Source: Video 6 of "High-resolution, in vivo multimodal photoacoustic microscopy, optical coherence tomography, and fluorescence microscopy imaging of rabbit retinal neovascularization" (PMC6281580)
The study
The authors built a system combining photoacoustic microscopy (PAM), optical coherence tomography (OCT) and fluorescence microscopy, and test it on the retinas of living, anaesthetised rabbits, with or without new vessel growth induced by intravitreal VEGF.

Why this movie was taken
It is one of four real-time OCT or PAM B-scan movies of normal and VEGF-treated eyes. The printed title shows it is PAM; file order suggests a normal, untreated eye, but this is not stated, nor is albino or pigmented. No dye is used for PAM: 532 nm laser pulses are absorbed, mainly by haemoglobin (melanin also absorbs), and the resulting ultrasound is detected. Colour from black through red to yellow appears to show increasing signal. Single panel, a repeated cross-section: lateral position across (7.2 mm line, 256 pixels), depth downwards, axes in mm. Arrows label the retinal vessel (RVs) and choroidal vessel (CVs) layers. Displayed at 3.8 Hz; no clock.

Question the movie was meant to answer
What can be seen of the retinal and choroidal vessels in a live PAM cross-section, and how does the picture behave over time?

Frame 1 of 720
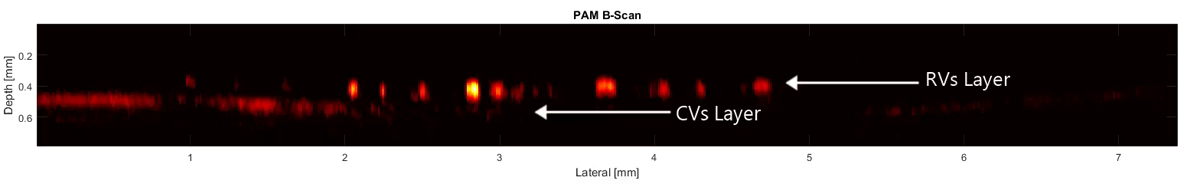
This is the back of a living rabbit's eye, where two circulations feed the retina. In rabbits, retinal vessels are known to be confined mainly to the medullary rays, two wing-shaped bands of myelinated nerve fibres beside the optic disc, where they lie on or near the inner surface. The choroid, a dense vascular bed behind the pigment epithelium, supplies the photoreceptors and most of the avascular retina. Haemoglobin in red cells absorbs each 532 nm pulse, warms, expands and emits ultrasound, so blood provides its own contrast. The movie tests whether both beds can be followed live along one line.

Both beds are carrying blood here. Retinal vessels cut across their course form separate spots near 0.4 mm depth, clustered between about 2 and 4.8 mm, with the strongest near 2.8 mm; this patchiness fits a medullary ray. The choroid gives a more continuous band about 0.1 mm deeper, clearest away from that cluster, although pigment-epithelium melanin could contribute if the eye is pigmented. The choroid almost fades beneath the retinal vessels and is weak on the far side, probably from absorption or scattering above it, or from uneven illumination and focus, rather than missing vessels. Brightness alone cannot distinguish arteries from veins, and one frame cannot show flow.

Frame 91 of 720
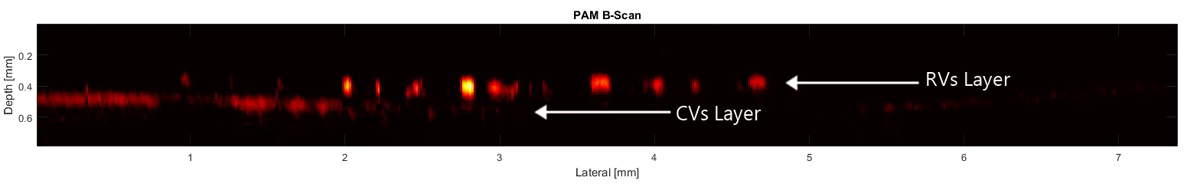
Both circulations stay filled with blood over these roughly 3 s, and no main retinal vessel opens, closes or clearly changes calibre. Each cross-section is held for about eight frames of the file, so only 11 new scans pass. The vessel near 2.8 mm stays strongest. The choroid stays weak beneath the vessel cluster and on the far side, though between about 1.3 and 2 mm it resolves into three clearer patches.

What does move is the imaged eye wall. Most retinal vessels slide gradually by about 0.02–0.03 mm along the scan line, while the one near 4.7 mm moves about half as far. From about the sixth scan the retina, and less clearly the choroid, also alternate in depth by up to about 0.02 mm from one scan to the next. Shared movement points to the eye or head moving, or to alternate sweeps crossing slightly different lines, rather than to vessels moving within the retina.

The fine streaks inside each vessel vary between scans without a trend, probably from laser energy, noise and passing red cells. Rabbit hearts beat about 150–220 times a minute in one study of ketamine- and xylazine-based anaesthesia (PMC12702160), so 3.8 scans a second cannot follow a pulse reliably.

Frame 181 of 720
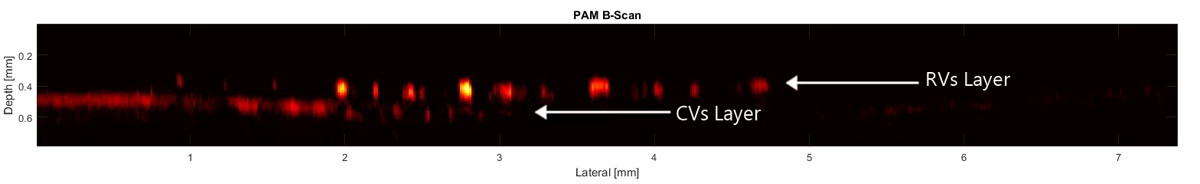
Both circulations remain perfused, and the main change over these roughly 3 s (11 scans) is probably which part of the vascular tree the scan line crosses. Retinal vessels and choroid alternate together in depth by about 0.02 mm, deeper in one scan and shallower in the next, so the picture switches between two neighbouring cuts.

Beneath that alternation the slow sideways slide continues, and it is graded. Between scans at like depth, vessels near 1 and 2 mm move by about 0.03–0.04 mm, those near 3–3.5 mm by about 0.02 mm and the one near 4.7 mm by only about 0.01 mm. Late on, the strongest signal in the group near 3 mm passes to its other side, and a small vessel separates more clearly from the one near 2.4 mm. The eye has probably drifted slightly across the scan line, so obliquely running or branching vessels are cut at new points. Sprouting or remodelling would be far too slow.

Beneath the cluster, faint spots near 0.6 mm recur and travel with the retina, probably choroidal vessels, so the choroid there is dimmed rather than missing.

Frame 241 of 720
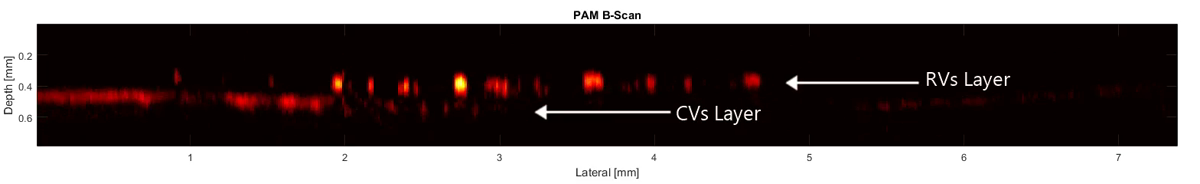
Both circulations remain filled over these roughly 2 s, seven scans, and the cut through the choroid is changing. Between the small vessels near 0.9 and 1.2 mm the choroid had been almost dark; it now strengthens to about twice its earlier level in the deeper scans but only slightly in the shallower ones. Refilling in every second scan is unlikely, so the slow slide, about 0.02 mm further over this interval, has probably brought one of two neighbouring cuts onto a more vascular strip.

Retinal vessels and choroid keep alternating together, by about 0.02–0.025 mm in depth from each scan to the next, and end shallow. Spots within the two layers largely keep their spacing, which fits the whole eye wall shifting relative to the scan. A switch every quarter second is too fast for breathing.

The group near 3 mm supports this. Its small side vessel separates and merges as the cut alternates, so its changing outline is reversible re-cutting of the same vessels.

The deep spots lying between retinal vessels are probably choroid. The fainter patches directly under the strongest vessel and the 3 mm group could instead be acoustic echoes of the vessels above.

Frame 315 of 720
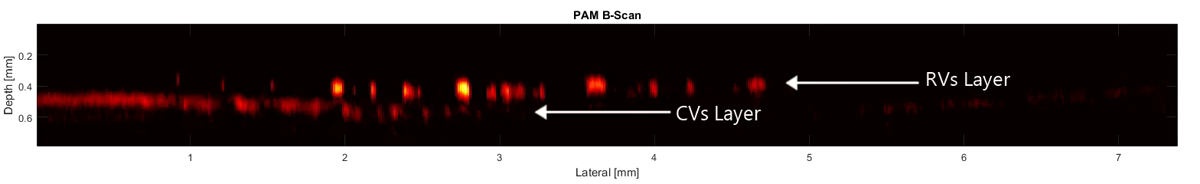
Both beds stay perfused over these roughly 2.5 s, nine scans. The slow sideways slide stops and begins to reverse about midway, while retinal vessels and choroid go on alternating together in depth by about 0.02–0.03 mm from each scan to the next, and are deep at the end. The vessel near 0.9 mm is weaker and narrower in the deep scans, and the choroid beyond it stronger. The small vessel near 1.2 mm is visible in most deep scans but comes and goes in the shallow ones. These reversals from scan to scan indicate new cuts through the same vessels, not closure or constriction.

Under the 0.9 mm vessel, the choroid has a narrow gap that stays aligned with it, so haemoglobin in that vessel is probably absorbing light before it reaches the choroid. This strengthens the shadowing explanation. Beneath the main cluster, however, the choroid is also dim between vessels, so scattering by myelinated fibres probably contributes.

A fleeting spike near 0.5 mm is probably mistimed acoustic data, not a new vessel: single lines through the 2.4 and 2.8 mm vessels jump upward in the same way, leaving a dark slit behind.

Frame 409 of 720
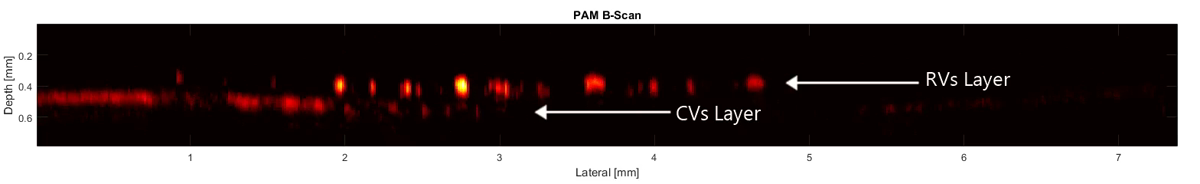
Both circulations remain perfused over these roughly 3 s, 11 scans, and no vessel shows a lasting change. Retinal vessels and choroid alternate in depth from each scan to the next by about 0.02–0.025 mm, ending shallow, while the slow drift runs back the other way: vessels slide by about 0.01 mm and the eye wall settles by nearly as much.

The interval begins on a deep scan and ends on a shallow one, so its end points exaggerate change. The small vessel near 0.9 mm looks broader and stronger at the end, and the choroid between it and the 1.2 mm vessel thins to scattered patches, but both differences come and go with each scan; scans at like depth match closely. The choroid beyond these vessels stays strong throughout, arguing against a general fall in perfusion or laser energy. The two alternating cuts probably cross a more and a less vascular strip, though a local pulse in blood content cannot be excluded.

The 1.2 mm vessel brightens and fades irregularly, as expected for a small vessel at the edge of the scan plane. The choroidal gap near 1.2 mm persists as the vessel above fades, so shadowing alone cannot explain it.

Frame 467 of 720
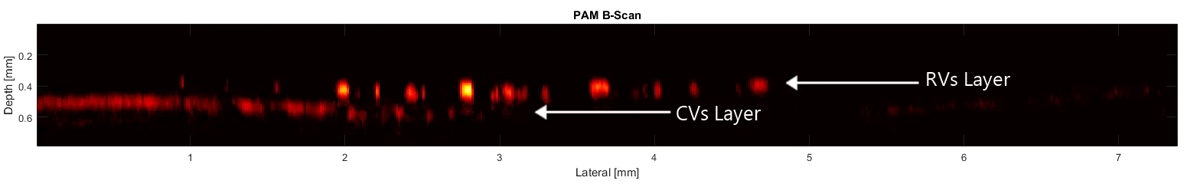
Both circulations remain perfused over these roughly 2 s, seven scans, and alternate scans repeatedly bring the same strip of choroid in and out of the scan plane. Retina and choroid switch together between a shallow position and one about 0.03 mm deeper with every scan, ending deep and slightly to one side. Each time they are deep, the choroid between the vessels near 0.9 and 1.2 mm fills in as a nearly continuous band and the 0.9 mm vessel weakens and narrows. Each shallow scan thins that band to patches and strengthens the vessel.

Neighbouring choroid stays strong throughout, which favours re-cutting over pulsing blood volume, though a local volume change in time with the alternation remains possible.

The 1.2 mm vessel follows the alternation less closely: it is clear in some deep scans but faint in the last, so some independent sideways movement probably persists. The wider choroidal gap beneath it remains even then, again suggesting a real vessel-poor space as well as shadowing.

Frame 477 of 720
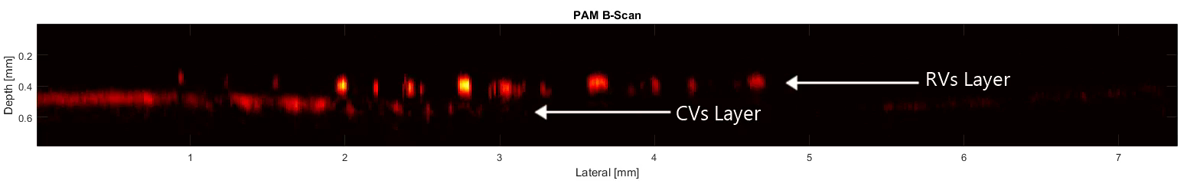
Both circulations remain perfused as the scan advances by just one, about a quarter of a second, and the eye wall returns to its shallow position. Retina and choroid lie about 0.03 mm shallower, with a sideways slip of at most about 0.015 mm. As in earlier shallow scans, the 0.9 mm vessel looks slightly broader and the choroid between it and the 1.2 mm vessel is weaker and patchier, supporting re-cutting of the same strip rather than lost blood supply.

The choroid between about 1.4 and 2 mm also changes texture. A sharp slit near 1.75 mm becomes a softer dim stretch between two stronger patches. No retinal vessel lies above it, so shadowing is unlikely; the patches are probably neighbouring choroidal vessels cut slightly differently, although the slit is narrow enough to be one poor laser line. A dim stretch also lies beneath the small vessel near 1.55 mm, but at about 0.1 mm it is wider than the vessel, so shadowing can explain only part of it.

The far choroid beyond 5.5 mm stays weak but detectable.

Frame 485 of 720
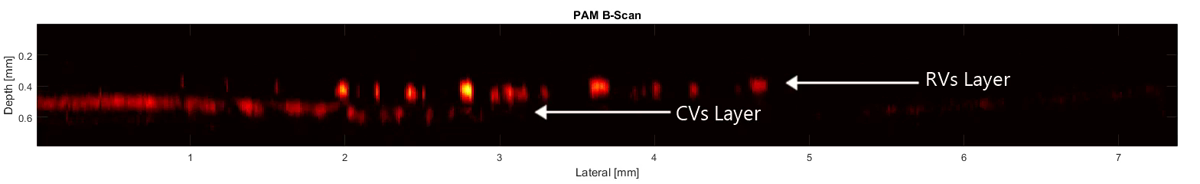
Both circulations remain perfused as the next scan, about a quarter of a second later, finds the eye wall deep again, reversing the previous step. Retinal vessels and choroid lie roughly 0.03 mm deeper with little sideways shift. The choroid between the vessels near 0.9 and 1.2 mm fills in again from faint patches to a nearly continuous band, while the 0.9 mm vessel weakens and narrows. So quick a return again favours the scan line crossing a neighbouring strip, although a local blood-volume pulse cannot be excluded.

The choroidal gap beneath the 0.9 mm vessel stays aligned and is slightly narrower and less dark, as expected if haemoglobin in the vessel casts the shadow. The 1.2 mm vessel is clear again over its wider gap, so it followed the alternation this time. The far choroid shows the same weak, broken signal, with no change beyond its usual flicker.

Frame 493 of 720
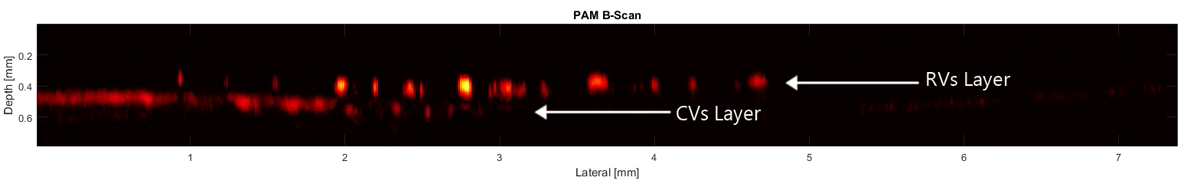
Both circulations remain perfused while the eye wall returns to its shallow position in the next scan, completing a shallow–deep–shallow cycle in about half a second since frame 477. Retinal vessels and choroid lie about 0.03 mm shallower with almost no sideways shift. That is far too fast for breathing, reported at about 22–42 a minute in rabbits under ketamine- and xylazine-based anaesthesia (PMC12702160). One cycle per two scans is also the fastest rhythm this sampling can show, so a faster beat could be disguised as this one.

The 0.9 mm vessel strengthens and broadens by only about one lateral scan step, so this is no evidence of dilation. The choroidal gap beneath it widens and darkens, supporting haemoglobin shadowing. Beyond that gap the choroid returns to faint patches while the stretch on the other side stays strong. Such repeatable, opposite changes favour re-cutting over altered perfusion.

Some choroidal spots beneath the main cluster also dim, whereas the large vessels near 2.8, 3.6 and 4.7 mm barely change. Only structures that differ between the two cuts respond, which also speaks against a general change in illumination.

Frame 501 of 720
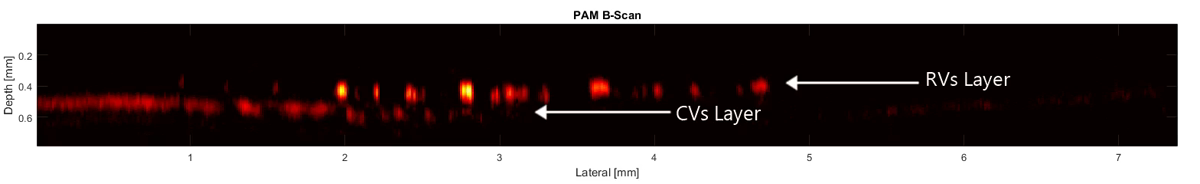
Both circulations remain perfused as the next scan finds the eye wall deep again, retinal vessels and choroid together about 0.03 mm deeper, their spacing kept and sideways shift minimal. The 0.9 mm vessel dims, its choroidal shadow narrows slightly, and the choroid beyond fills in from faint patches, much as at frame 485. Choroidal spots beneath the near side of the main cluster brighten too. The main vessels near 2 and 2.4 mm strengthen at most slightly, within their usual scan-to-scan scatter. A small retinal vessel weakening while nearby choroid strengthens in the same scan rules out a simple change in laser energy and again favours a changed cut over altered perfusion.

Deep scans recur every second scan, about half a second apart, or near 1.9 cycles a second. That is several times faster than rabbit breathing. A heart near 114 beats a minute would fit, though that is slower than the 150–220 reported in rabbits under similar drugs (PMC12702160). Because the switching has kept step with every scan, alternate sweeps following slightly different lines are an equally serious explanation.

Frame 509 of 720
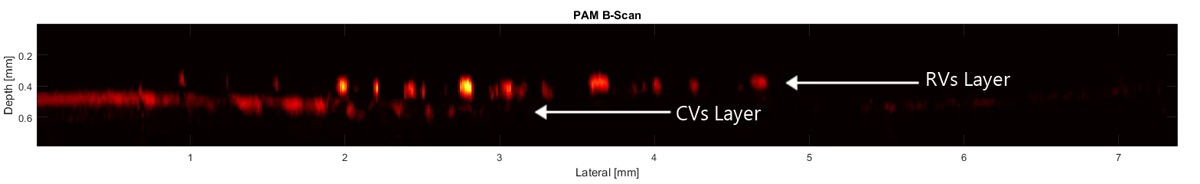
Both circulations remain perfused while the next scan carries retinal vessels and choroid together to a position about 0.03 mm shallower with little sideways shift. The 0.9 mm vessel strengthens and the choroid beyond it weakens; the gap beneath stays aligned with the vessel but does not clearly widen this time. Otherwise this repeats the picture at frame 493 and again favours a changed cut over altered perfusion.

Shallow positions at frames 477, 493 and 509 are simply every second scan, about half a second apart. A body rhythm would have to hold almost exactly half the scan rate, or alias to it, to stay in step like this. Breathing is too slow, so a steady heartbeat near 1.9 Hz and alternating scan lines remain the main candidates.

A narrow spike stands above the choroid near 0.7 mm, with a gap beneath it. It spans about one scan line, so displaced acoustic data are more likely than a newly filled vessel.

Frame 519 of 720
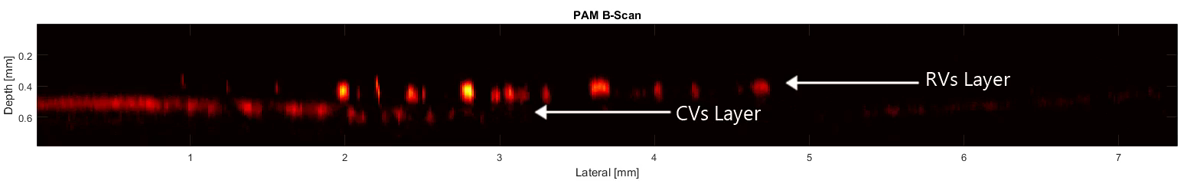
Both circulations remain perfused as the next scan, about a quarter of a second later, finds retinal vessels and choroid together roughly 0.03 mm deeper with little sideways shift. The 0.9 mm vessel narrows, the darkest part of its choroidal shadow shrinks, and the choroid beyond strengthens, while the small 1.2 mm vessel sharpens. This matches earlier deep scans, so the scan line is probably recutting the same vessels rather than recording constriction or refilling.

Deep positions at frames 485, 501 and 519 are again every second scan, with no slip. That regularity cannot by itself separate an undersampled heartbeat from alternating scan lines, but it leaves little room for breathing.

The spike near 0.7 mm has disappeared and the choroid beneath it is continuous again, supporting displaced acoustic data rather than a vessel. The 2.2 mm vessel now looks drawn out in depth and slanted; with its neighbours still compact, line-to-line timing error or an oblique cut is likelier than a real change of shape.

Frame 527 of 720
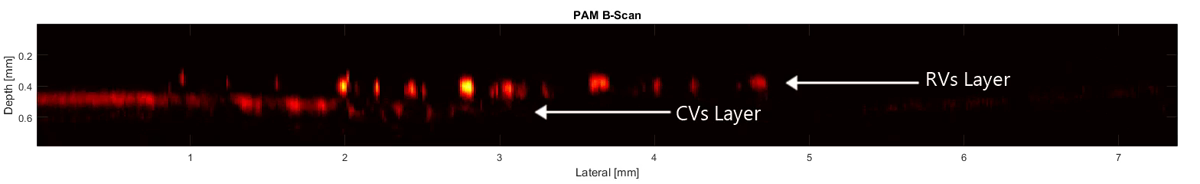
Both circulations remain perfused while the next scan returns retinal vessels and choroid together to a position roughly 0.03 mm shallower with little sideways shift. The 0.9 mm vessel strengthens and broadens and the choroid beyond it weakens, as in earlier shallow scans, which again favours a changed cut over dilation and lost perfusion. The alternation still keeps step with the scan, a quarter of a second each way, without revealing its driver.

The choroidal gap beneath the 0.9 mm vessel stays aligned and becomes wider and darker than in the previous scan, still consistent with haemoglobin shadowing. The 1.2 mm vessel is also clear, although it is often faint in shallow scans, so it does not follow depth reliably. A small vessel at the edge of the scan plane would behave this way.

The 2.2 mm vessel is compact again, supporting timing error or an oblique cut. A faint spike above the choroid near 0.85 mm is probably another displaced line, not a new vessel.

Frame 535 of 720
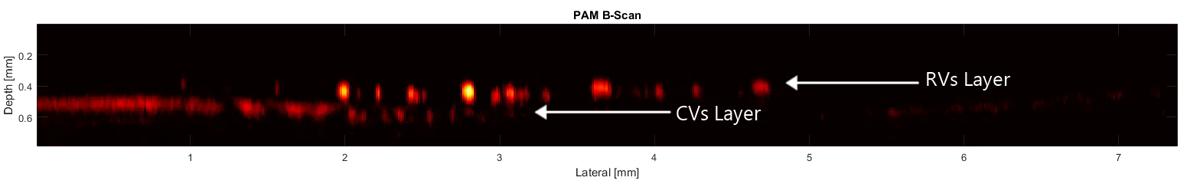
Both circulations remain perfused as the next scan finds retinal vessels and choroid together about 0.03 mm deeper with little sideways shift. The 0.9 mm vessel fades to a trace, and the choroidal gap beneath it largely fills as the band extends toward 1.2 mm. Less haemoglobin in the light path would lift the shadow just there, but the wider filling probably again needs a new cut through neighbouring choroid. Choroidal spots beneath the near side of the main cluster also strengthen, as in earlier deep scans.

The alternation has now kept step through every scan since frame 467, a quarter of a second at a time, without revealing whether heartbeat or scanning drives it. The 1.2 mm vessel is almost lost rather than sharper, while its choroidal gap persists, so it is probably near the edge of the scan plane, where slight independent drift can remove it.

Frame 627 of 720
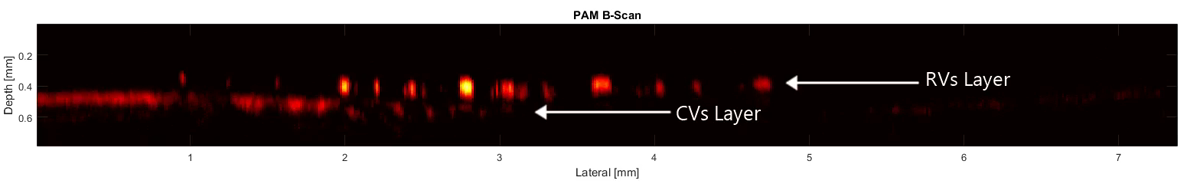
Both circulations remain perfused over these roughly 3 s, 11 scans, with the main retinal vessels keeping their order, spacing and approximate calibre. Retina and choroid keep alternating between deep and shallow with every scan, but the step shrinks to about 0.015 mm midway and then grows back to about 0.025 mm, ending shallow. The eye wall also slides sideways by at most 0.02 mm and drifts slightly.

The alternation weakens without losing step: deep and shallow scans never change places. While it is weak, the 0.9 mm vessel stays fairly visible in the deep scans as well as the shallow ones, as expected if the two cuts lie closer together. A heartbeat slowly shifting against the scan clock could produce such a dip; so could drift of the eye beneath two fixed scan lines.

A choroidal gap stays aligned beneath the 0.9 mm vessel, again consistent with haemoglobin shadowing. Its small neighbour near 1.2 mm reappears in most scans and is faint at the shallow end, so it was lost from the cut at frame 535, not closed. Nothing suggests new vessel growth or a sustained loss of blood supply.

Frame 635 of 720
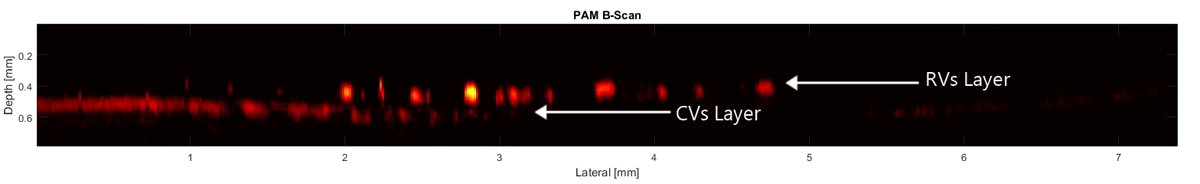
Both circulations remain perfused while the next scan, about a quarter of a second later, finds retina and choroid together about 0.03–0.04 mm deeper and 0.01–0.03 mm to one side, a clearer sideways slip than in most recent steps.

The 0.9 mm vessel, now nearer 1 mm, dims and narrows to a few scan lines, and the choroidal gap beneath narrows and moves with it, strong support for haemoglobin shadowing. Beyond it the choroid fills from faint patches into a band reaching about 1.2 mm, too wide for a lifted shadow alone, so the line has probably recrossed better-vascularised choroid. A dark gap remains beyond that band, shifted to about 1.25–1.3 mm, so a vessel-poor space persists in both cuts although its edges depend on where the cut falls.

Choroidal spots beneath the near side of the main cluster also strengthen, as in earlier deep scans. The 2.2 mm vessel is drawn out and slanted again while its neighbours stay compact. One-line spikes near 0.3 and 0.7 mm, with gaps below, make mistimed acoustic lines likelier than a change in vessel shape.

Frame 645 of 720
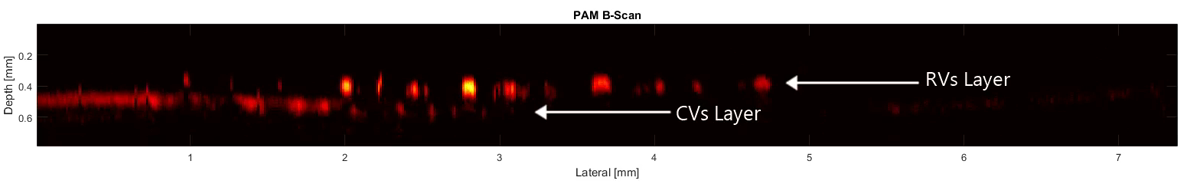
Both circulations remain perfused as the next scan carries retina and choroid together about 0.03 mm shallower. The main retinal vessels slip back sideways by at most about 0.02 mm, and the vessel near 1 mm broadens almost in place.

As that vessel strengthens, a dark gap opens in the choroid directly beneath it, again as expected if its haemoglobin takes the light. The choroid beyond thins to patches and the dark gap beyond the patches widens back toward 1.15 mm, so the fuller band at frame 635 was reversible. This again favours re-cutting over lost blood supply.

The thin spikes near 0.3 and 0.7 mm persist on almost the same scan lines and shift with the choroid, joined by others near 0.65 and 1.45 mm, each with a gap below, and the 2.2 mm vessel is still drawn out. Several single lines displaced together, one of them through a known vessel, fit mistimed acoustic data better than a set of tiny absorbing vessels.

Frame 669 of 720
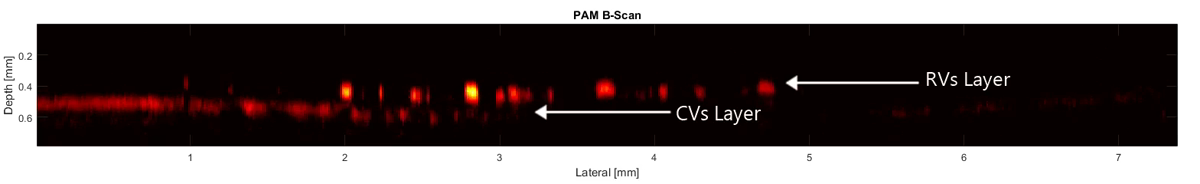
Both circulations remain perfused over these three scans, less than a second, while the eye wall sinks, rises and sinks again, carrying retina and choroid together by about 0.02–0.03 mm each way. The alternation therefore continues scan by scan, at its earlier strength and without a slip.

The vessel near 1 mm weakens in each deep scan and broadens in the intervening shallow one, while the choroid beyond it fills in when deep and thins when shallow. That reversal again favours re-cutting over constriction and changing blood supply. Its choroidal shadow stays aligned and remains distinctly dark at the final deep position, so even this narrower cut probably holds enough haemoglobin to block the light.

The spikes near 0.65 and 0.7 mm vanish by the first deep scan and do not return at the next shallow one, with the choroid beneath continuous again. That supports intermittent mistimed acoustic lines rather than vessels.

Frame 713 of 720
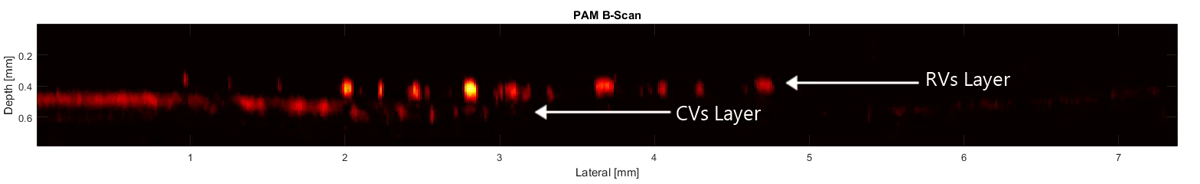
Both circulations remain perfused over these five scans, little more than a second, and retina and choroid rise, sink, rise, sink and rise together by about 0.02–0.03 mm. Shallow and deep scans still take strict turns, as they have done since early in the movie. Breathing is too slow for this. A heartbeat would need to stay almost exactly at half the scan rate, about 114 beats a minute, or at a rate that aliases to it, so alternating scan lines remain at least as likely.

The vessel near 1 mm is stronger at each shallow position and weaker at each deep one, with its choroidal shadow roughly following, which again fits re-cutting and absorption by haemoglobin. Just beyond that shadow, however, the choroid is stronger at the last shallow position than at the one before, so equal depth does not guarantee the same cut; slight independent drift probably persists.

Two small retinal vessels differ: the one near 1.25 mm tends to be clearer when deep, while the one near 1.55 mm tends to show when shallow. General gain or loss of blood would not explain that. The main vessels show no lasting change in calibre, and nothing suggests new growth.

